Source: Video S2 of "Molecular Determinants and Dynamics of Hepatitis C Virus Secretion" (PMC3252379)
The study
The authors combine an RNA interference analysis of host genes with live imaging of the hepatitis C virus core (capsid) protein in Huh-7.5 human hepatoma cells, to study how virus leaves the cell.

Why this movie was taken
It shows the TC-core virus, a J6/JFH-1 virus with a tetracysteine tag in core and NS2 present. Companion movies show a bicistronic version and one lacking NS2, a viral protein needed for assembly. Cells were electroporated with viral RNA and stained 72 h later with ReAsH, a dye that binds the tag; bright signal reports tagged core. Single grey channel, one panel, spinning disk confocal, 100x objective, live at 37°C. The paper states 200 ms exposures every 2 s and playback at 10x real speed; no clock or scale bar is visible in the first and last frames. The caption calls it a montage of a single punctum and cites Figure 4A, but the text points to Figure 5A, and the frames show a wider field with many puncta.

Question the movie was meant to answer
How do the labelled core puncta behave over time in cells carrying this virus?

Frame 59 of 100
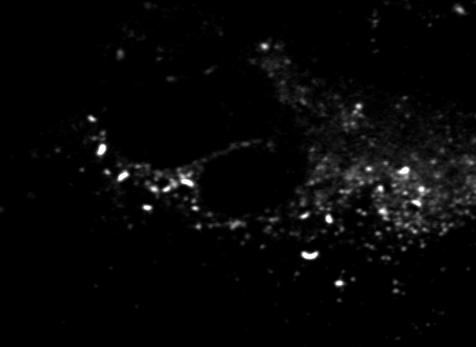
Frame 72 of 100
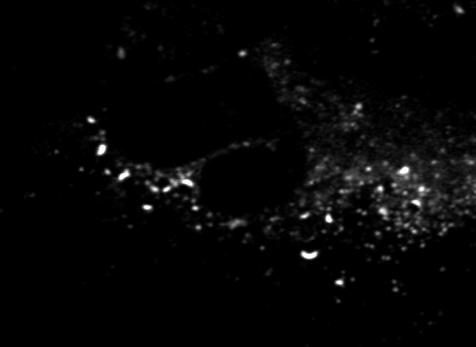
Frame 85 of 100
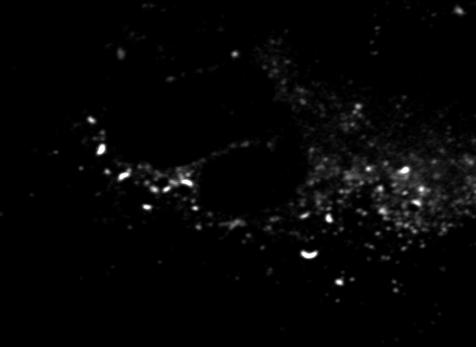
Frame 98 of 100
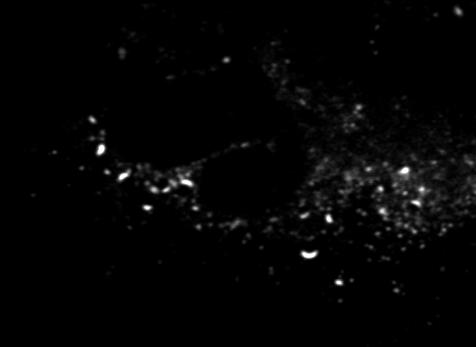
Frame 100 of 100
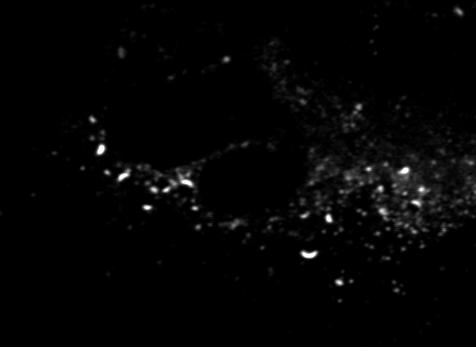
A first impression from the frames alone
The one clear core carrier leaves its arm and runs in bursts onto the line of a pre-existing core-bearing strand. Seen: a single bright core punctum leaves the cloud of fine puncta in the arm, follows the edge of the dark area with pauses and quick single-interval steps, and ends almost in line with a faint core strand. That strand was visible from the earliest frames and reached nearer to the carrier's final position early in the movie than late. Inference: the route may have been laid down before the run, as a perinuclear microtubule or an ER or nuclear-envelope tubule that already carries core. If so, the movement leads along the nucleus toward other core rather than toward the cell edge, which would suit transfer between core sites at least as well as secretion. The sheets do not show contact or fusion with the strand.

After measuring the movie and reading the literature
Virus-core carrier runs along a dark area's rim
One bright dot of hepatitis C virus core moves in bursts along the edge of a dark, probably nuclear area and stops near a faint row of older core spots; it starts about 1.9 µm off their line and meets it only at the end, and the authors show this same run in their Figure 5A.

Hepatitis C core must travel between lipid droplets, ER and the secretory pathway. The first reader saw one bright punctum leave a cytoplasmic arm and run onto the line of an older core-bearing strand, and proposed that the strand marks its route.

What cannot be tested comes first: there is no microtubule, ER or nuclear label, no depth and one event, so mechanism stays inferred.

The run is real. From frame 59 to 100 the punctum moves 6.4 µm net, in bursts of up to 7.4 px with pauses and short reversals. A static neighbour never steps more than 0.9 px, drift is about 1 px, and the arm's fine puncta stay behind.

The route idea fares less well. At the start the carrier lies 8-12 px above the early strand line; the offset shrinks to about 2 px where it stops. In 3 of 3 frames where a strand-line bead and the carrier share the same x, they are about 1.9 µm apart, more than the carrier's width. The reader's own refutation test is met for most of the run. The last stretch is open. There the stop falls on the old line, the strand itself shifts 2-5 px toward the track, and one cubic fits late strand and track within 1-2 px. A very faint gap signal exceeds background in 9 of 9 frames from 92 on, but by a few grey levels at most. Contact is neither shown nor excluded.

Why did the strand once reach farther? Its eastern end was a faint bead that moved. It went toward the arm in frames 27-37, and a bead did so again in frames 46-63; these may be one object or two. Bleaching and a clipped black level add to the fading.

Arrival on a strand is seen in 0 of 5 other movies. One, S1, shows an edge run with no visible strand.

The top row of Figure 5A is this same punctum, at frames 52 to 90 in steps of two: rms 0.45 px, step correlation 0.986. This resolves the caption puzzle and puts the stated 40 s in doubt. The crop omits the strand. The paper already reports saltatory, bidirectional, microtubule-dependent motion, and PMC3197604 reports core puncta on microtubules, frequently retrograde.

I judge this ordinary microtubule-type transport, about 78%. What is left as new is the local geometry of one already published run: it follows a dark rim toward other core.

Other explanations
1. Carrier follows the very tubule or microtubule marked by the strand. Whole run: about 10%. Last 1-2 µm only: about 45%. For: final stop on the old line, late cubic fit 1.0-1.8 px, strand shifting toward the track. Against: 12-13 px apart in 3 of 3 frames at the same x, early joint fits 3-4 px rms. Caveat: the bead at x 252-256 sits by the arm and may be arm material by then.

2. Delivery to the strand, or transfer between core sites. About 10%. For: net motion toward other core; faint gap signal in 9 of 9 frames from 92 on. Against: still about 2 µm from the nearest bead, and no rise in strand signal. The movie ends too soon.

3. Passive movement of arm, nucleus or field. Under 3%. The carrier goes 40 px with the arm left behind and drift about 1 px. The strand's own 2-5 px shift shows that local membranes do move, but this is far less than 40 px.

4. Strand retreat is bleaching and black-level clipping. Contributes; not the whole cause, as the bead changes position.

5. Identity switch. Under 2%: isolated and brightest from frame 59 on, and the track matches the montage.

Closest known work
PMC3252379 (source, opened): same punctum in Figure 5A; saltatory, bidirectional, microtubule-dependent transport. Strand not mentioned in what I read.

PMC3197604 (opened, passages; nearest other paper): tetracysteine core in live Huh-7.5; dim reticular core, static droplet caps, and small motile puncta on microtubules 'frequently in a retrograde direction', stopped by nocodazole. Same: inward core movement is known. Differs: no convergence on a core strand at a nuclear rim in the passages read.

PMC3815211 (opened, passages): droplets coated with a core domain move both ways, about 40 nm/s; different cargo and construct.

PMC4048239 (opened, passages): core and NS5A carried on microtubules from the perinuclear region to droplets and plasma membrane; no single-punctum path of this kind in the passages read.

PMC7949066 (search listing only, not opened): core translocation from droplets to ER.

Left as new: only the local geometry of one run, its offset from and final convergence on a core-bearing line.

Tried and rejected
A single curve for early strand and track (order 1-3 fits leave about 3-4 px rms). Field drift (about 1 px). Strand retreat as bleaching alone. A strand under the S1 edge run (none seen). Not rejected after rechecking: a faint late link (above background in 9 of 9 frames from 92, 0.4-4.4 grey levels); my first draft called the gap mostly background. The lower-strand fit at x 210-265 missed the structure, so only x 180-195 serves as the drift check. Bead tracking near x 252-256 may merge with arm signal; the eastward travel before that shows in the kymograph.

